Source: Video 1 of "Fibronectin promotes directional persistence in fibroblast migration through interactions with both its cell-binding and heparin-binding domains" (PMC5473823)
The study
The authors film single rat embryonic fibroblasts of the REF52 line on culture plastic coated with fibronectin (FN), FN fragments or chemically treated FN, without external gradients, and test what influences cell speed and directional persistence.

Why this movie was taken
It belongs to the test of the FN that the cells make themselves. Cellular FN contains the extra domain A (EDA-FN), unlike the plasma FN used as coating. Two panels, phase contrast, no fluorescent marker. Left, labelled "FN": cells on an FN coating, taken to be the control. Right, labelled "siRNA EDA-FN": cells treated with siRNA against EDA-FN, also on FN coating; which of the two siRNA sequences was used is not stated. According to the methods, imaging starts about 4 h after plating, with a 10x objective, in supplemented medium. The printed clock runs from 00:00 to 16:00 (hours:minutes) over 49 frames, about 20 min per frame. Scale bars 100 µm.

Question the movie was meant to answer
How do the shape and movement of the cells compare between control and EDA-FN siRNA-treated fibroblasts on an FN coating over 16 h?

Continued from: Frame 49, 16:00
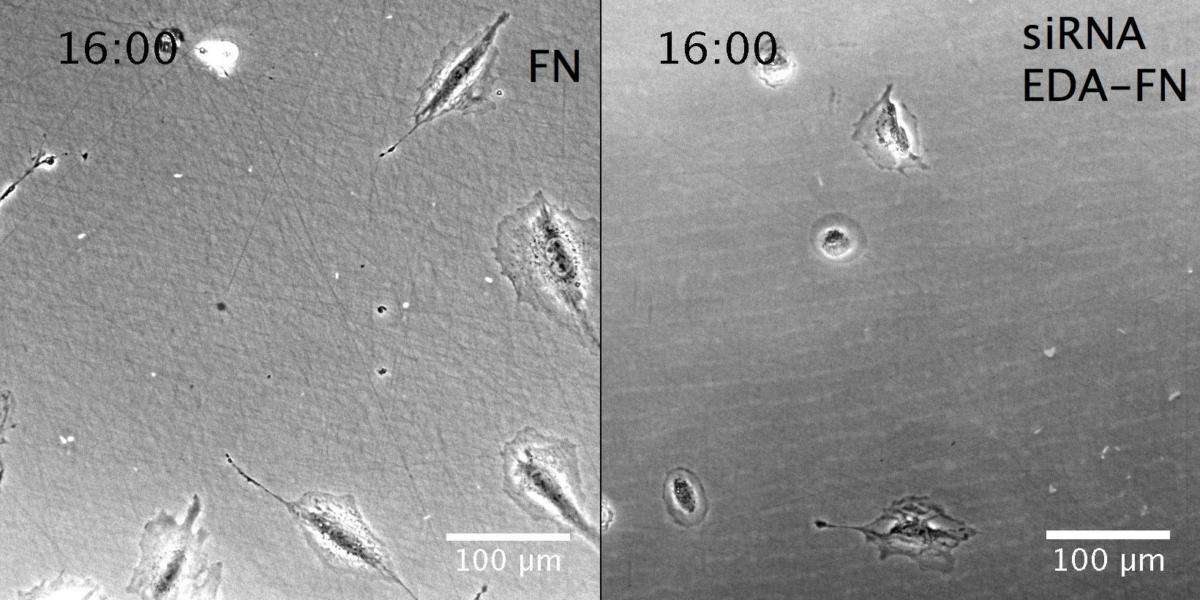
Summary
Fibroblasts migrate when one protrusion dominates, its adhesions hold, and contraction releases the rear. Control cells were already elongated at 00:00, about 4 h after plating, but until about 05:00 they mainly extended and retracted competing edges around nearly stationary bodies. From 05:00 to 08:40 two of them shifted along their long axes. The large spindle gained about 40 µm while its tail stayed anchored, released it at about 09:20, then advanced another 25 to 30 µm by 10:40. It did not keep that course: lamella regrew at its rear by 11:40, and a flank became the temporary front by 14:40. Other controls elongated with little body movement, and the top one rounded at 16:00.

Among siRNA-treated cells, the small ringed and rounded ones barely changed. The lower-right cell gained two points by 01:00, lost them by 05:00 and regained them by 06:40, while its thick body kept roughly the same axis and stayed in place. Two upper cells, probably a touching pair, slid their bodies past each other without leaving. Probably the treated cells protruded without lasting front-rear asymmetry.

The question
The movie answers this partly. Control fibroblasts were spindle-shaped or triangular from 00:00, and two travelled: between 00:00 and 12:40 the large spindle's body moved roughly 85 µm and the formerly triangular cell's about 50 µm. Three other controls moved about 15 µm or less. The siRNA-treated cells were mostly rounded or ringed and showed 10 µm or less of net travel by 16:00, although the lower-right one elongated at 03:00, 06:40 and 12:40. For scale, earlier work on REF52 cells called a cell motile once it moved over 50 µm, and 87% did so on FN in 10% serum (PMC4796868). Depletion therefore goes with weaker polarity and movement here, without abolishing elongation. Few cells, two of the treated ones in contact, unverified knockdown, no visible control siRNA or rescue, and possible poor health prevent a causal conclusion. With so little travel, directional persistence cannot be compared reliably.

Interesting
1. The large spindle's rear adhesion held while its body advanced, and after release (about 09:20) it moved at about twice its average pace since 05:00. Rear attachment may act as a partial brake. Confidence is moderate: this is one event, and the cell was already speeding up before release. Paxillin imaging with traction force microscopy, plus mild ROCK or calpain inhibition, would test it.

2. The lower-right siRNA-treated cell re-elongated along its former axis (03:00, 06:40), and its thick body kept that alignment even when its outline rounded at 05:00. Persisting stress fibres, surviving adhesions, microtubules or residual deposited matrix might store orientation. Confidence is low, since it is one cell. Live actin, adhesion and microtubule markers, FN staining and brief nocodazole treatment could separate these.

3. The large spindle began moving away after its tail met its neighbour's tip (05:00 to 06:40). This could be contact inhibition of locomotion, or coincidence; confidence is low. The treated pair, by contrast, stayed in contact for 16 h. Many contacts could be compared with isolated cells, with and without N-cadherin or Eph blockade, and in both treatments to ask whether EDA-FN alters the response.

